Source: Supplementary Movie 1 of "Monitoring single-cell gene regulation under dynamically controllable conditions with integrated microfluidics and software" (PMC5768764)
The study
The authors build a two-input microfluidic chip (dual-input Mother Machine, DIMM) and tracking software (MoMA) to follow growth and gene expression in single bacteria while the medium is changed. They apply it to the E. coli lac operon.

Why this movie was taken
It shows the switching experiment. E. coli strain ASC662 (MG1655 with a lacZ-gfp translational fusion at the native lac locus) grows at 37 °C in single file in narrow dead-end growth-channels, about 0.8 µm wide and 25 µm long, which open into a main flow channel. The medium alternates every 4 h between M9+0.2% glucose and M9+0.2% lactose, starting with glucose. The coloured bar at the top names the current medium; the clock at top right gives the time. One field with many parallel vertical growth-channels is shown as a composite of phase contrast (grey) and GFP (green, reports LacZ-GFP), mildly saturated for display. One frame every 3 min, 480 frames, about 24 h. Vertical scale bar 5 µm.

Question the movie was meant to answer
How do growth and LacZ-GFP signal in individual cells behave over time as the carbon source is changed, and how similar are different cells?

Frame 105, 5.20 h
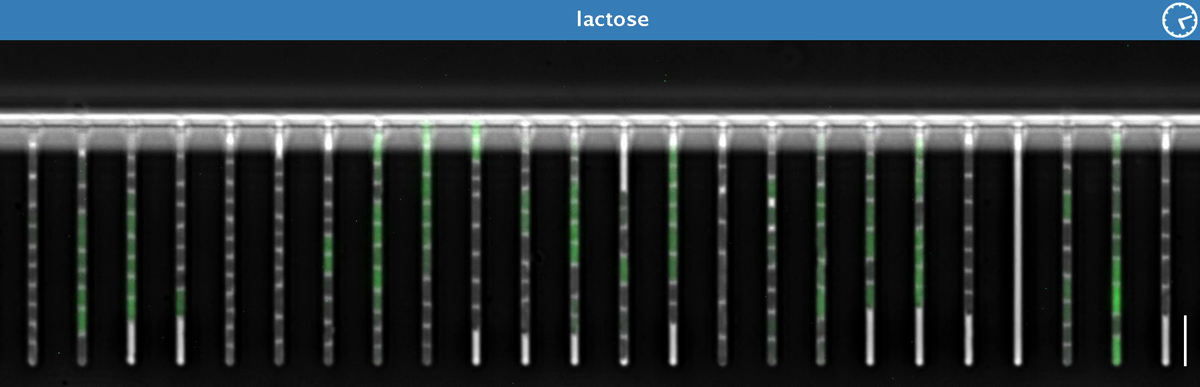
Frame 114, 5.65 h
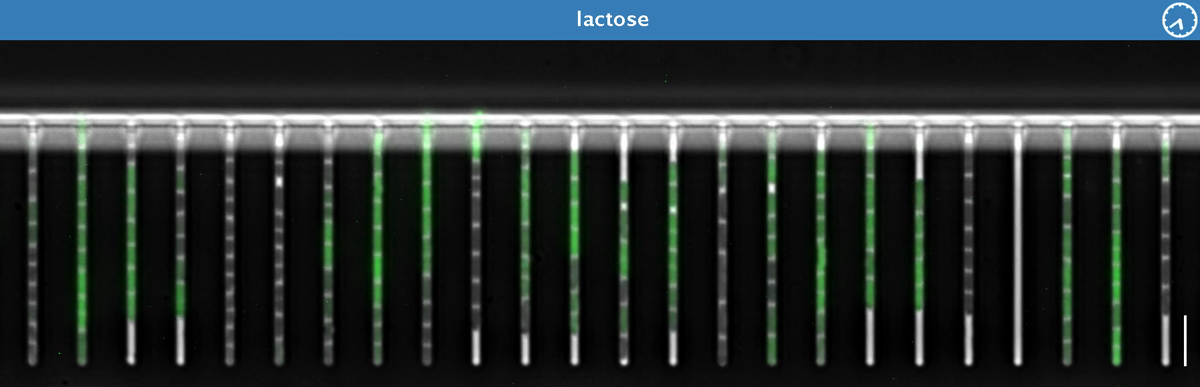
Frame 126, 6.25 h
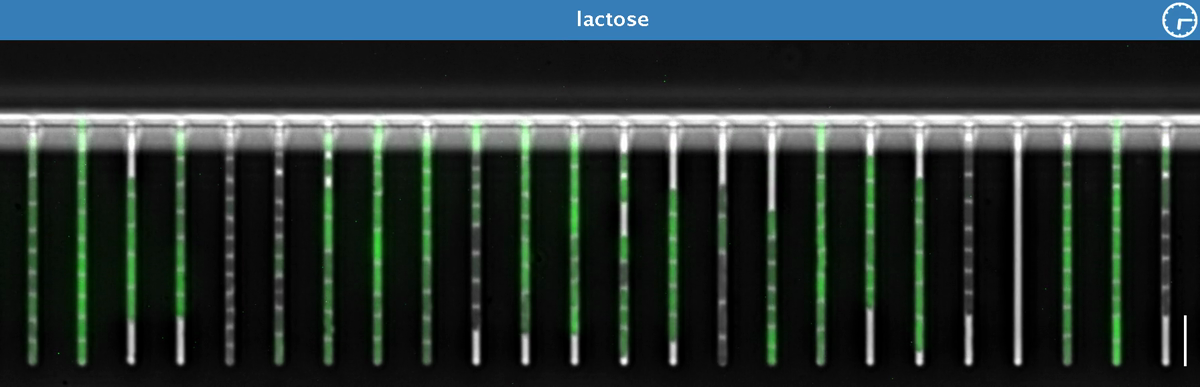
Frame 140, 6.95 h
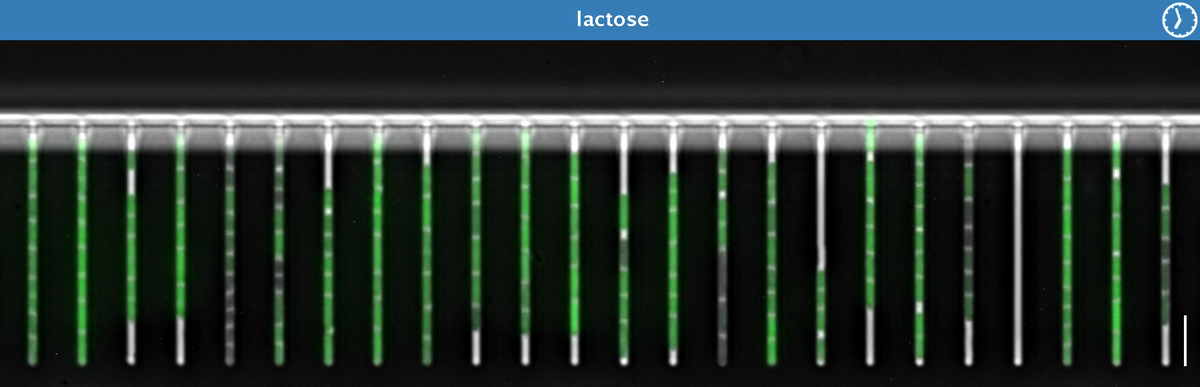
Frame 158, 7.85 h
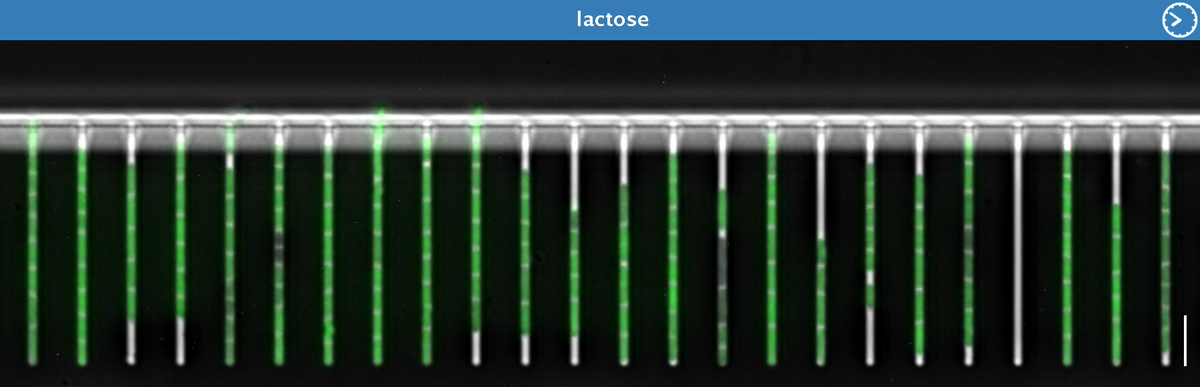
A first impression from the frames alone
Long-dark files switch on along most of their length within a short window, as if late cells were coordinated. The tenth lineage has a bright mouth cell from 5.20 h but stays mostly dark to 6.25 h. Cells from mouth to near the closed end then become positive within about 20 min. The first lineage goes from mostly dark at 5.65 h to positive along its length by 6.15–6.25 h. Independent rare events should look patchier after waits of 1.5–2 h. Shared ancestry could set similar timing. An alternative guess is neighbour help: lactose-fed cells leak sugars that could feed or prime dark relatives. Dark cells beside bright ones for hours in the sixth and fifteenth lineages argue against a strong, universal effect.

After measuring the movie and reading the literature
Late-responding bacteria switch on with their relatives
Bacteria sharing one narrow channel start using lactose at similar times, as this movie's own authors already reported; kinship explains most of it in our test, though one measurement leaves room for an extra effect of position.

When E. coli is moved suddenly from glucose to lactose, growth stops until the lac operon comes on. The first reader saw the first and tenth channels stay dark, then light up along their length, and asked whether late cells are coordinated by kinship or by neighbours.

The clustering is real but looser than described. I followed cell boundaries for 9 h and timed induction in 148 of 168 cells in 23 channels. Cells of one channel resemble each other (intraclass correlation 0.81; shuffles at most 0.23), also among lags over 100 min (0.58). But the best 20-min window holds only 6 of 9 cells in channel 1 and 4 of 7 in channel 10, and only 9 of 23 channels are tighter than equally late cells drawn at random. Cells turn on one by one. Phase-contrast growth resumption agrees with GFP, so display glow is not the cause.

The glucose phase dates each septum and so gives the pedigree. Lag similarity falls from sisters to distant kin (r2 0.84, 0.81, 0.71, 0.47). Adjacent cells differ more when less related (119 pairs, p<0.001). Flipping pedigree branches, which changes neighbours but not relatives, reproduces adjacent-cell likeness (p=0.55).

Some results go the other way. Kinship is not clear at distances of two or three cells (p=0.15, 0.25) nor among 44 late adjacent pairs (p=0.24). Second cousins further apart differ more in lag (136 pairs, flip p=0.002), although first cousins and distant kin do not show this. The flip test finds a 30% pull toward an earlier neighbour in 87% of simulations but a 10% pull in only 8%. All kin share a channel, so a channel-wide influence is not separable. I infer that kinship is the main cause (about 75%), with weak neighbour help or a depth gradient open. The mechanism is not seen in this movie.

The paper already reports the finding. Supplementary Note 5 calls it "visually striking" in this movie, Supplementary Fig. 8 and Fig. 2c plot the kin correlations, and Supplementary Fig. 9 shows lag to be more heritable than other traits. Later work links long lags to cells without lac molecules, and sister correlations were printed in 2013. What remains is a distance-against-kinship comparison from one movie, mostly null with one unexplained exception. It scores low.

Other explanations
1. Neighbour help within a channel (leaked sugars): about 10% as a material contributor. For: the second-cousin distance effect. Against: adjacent-cell flip test null; inner versus outer cousin quartets 17.1 versus 17.8 min, p=0.44, n=19; more distant quartets 18 versus 28 min, p=0.09, n=12, equal medians; dark cells beside bright ones. Power: a planted 30% pull toward an earlier neighbour is found in 87% of simulations, 20% in 48%, 10% in 8%; false positives 3%. Weak or channel-wide help is not excluded.

2. Local environment or depth in the channel: about 15% as a contributor. For: deeper cells induce later on average (rho 0.33, pooled cells not independent), which could also produce the distance effect. Against: the sign differs between channels and mouth cells are lost early; adjacent channels are uncorrelated (rho -0.09, p=0.56). Every related pair shares a channel, so a channel-wide effect is not separable from common founders here.

3. Independent rare events: rejected by channel shuffles for 23 channels together. Within the latest channels the spread alone does not reject it.

4. Halo or display artefact: rejected by growth resumption.

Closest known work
PMC5768764 (source, opened) is the nearest: same observation, same movie, same kinship explanation. What is left as new is only the comparison of kinship with physical distance, which is mostly null with one exception.
PMC7738171 (opened at passages): same system, 1,633 cells, bimodal lags, long lags in cells without lac molecules before the switch; no neighbour test in the passages read.
PMC3640066 (opened at passages): sister recovery delays correlate (r2 0.52), lags up to 250 min, ascribed to inherited proteins; microcolony assay; absence of a lag in some cells did not appear related to position in the colony.
PMC4822139, PMC7932692 (title and abstract opening only): growth-resumption memory and non-genetic inheritance between sisters.

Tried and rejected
Spread from bright neighbours: adjacent-cell flip test null. Cousin quartets: null. The earlier power simulation mishandled pedigrees after flipping and overstated sensitivity; replaced by a check. Regression on kinship and distance: divergence slope 0.045 (CI 0.008 to 0.082), distance 0.002 (CI -0.016 to 0.023); pooling hides the second-cousin effect. The simple permutation of pairs treats pairs as independent; for distance it was redone with pedigree flips, but the kinship permutations in a check were not. Undatable septa were treated as older than the movie; channel 6 was left out of pedigree tests for two such septa; white-void false cells dropped in channels 14, 19, 20, 24. Adjacent channels: uncorrelated.

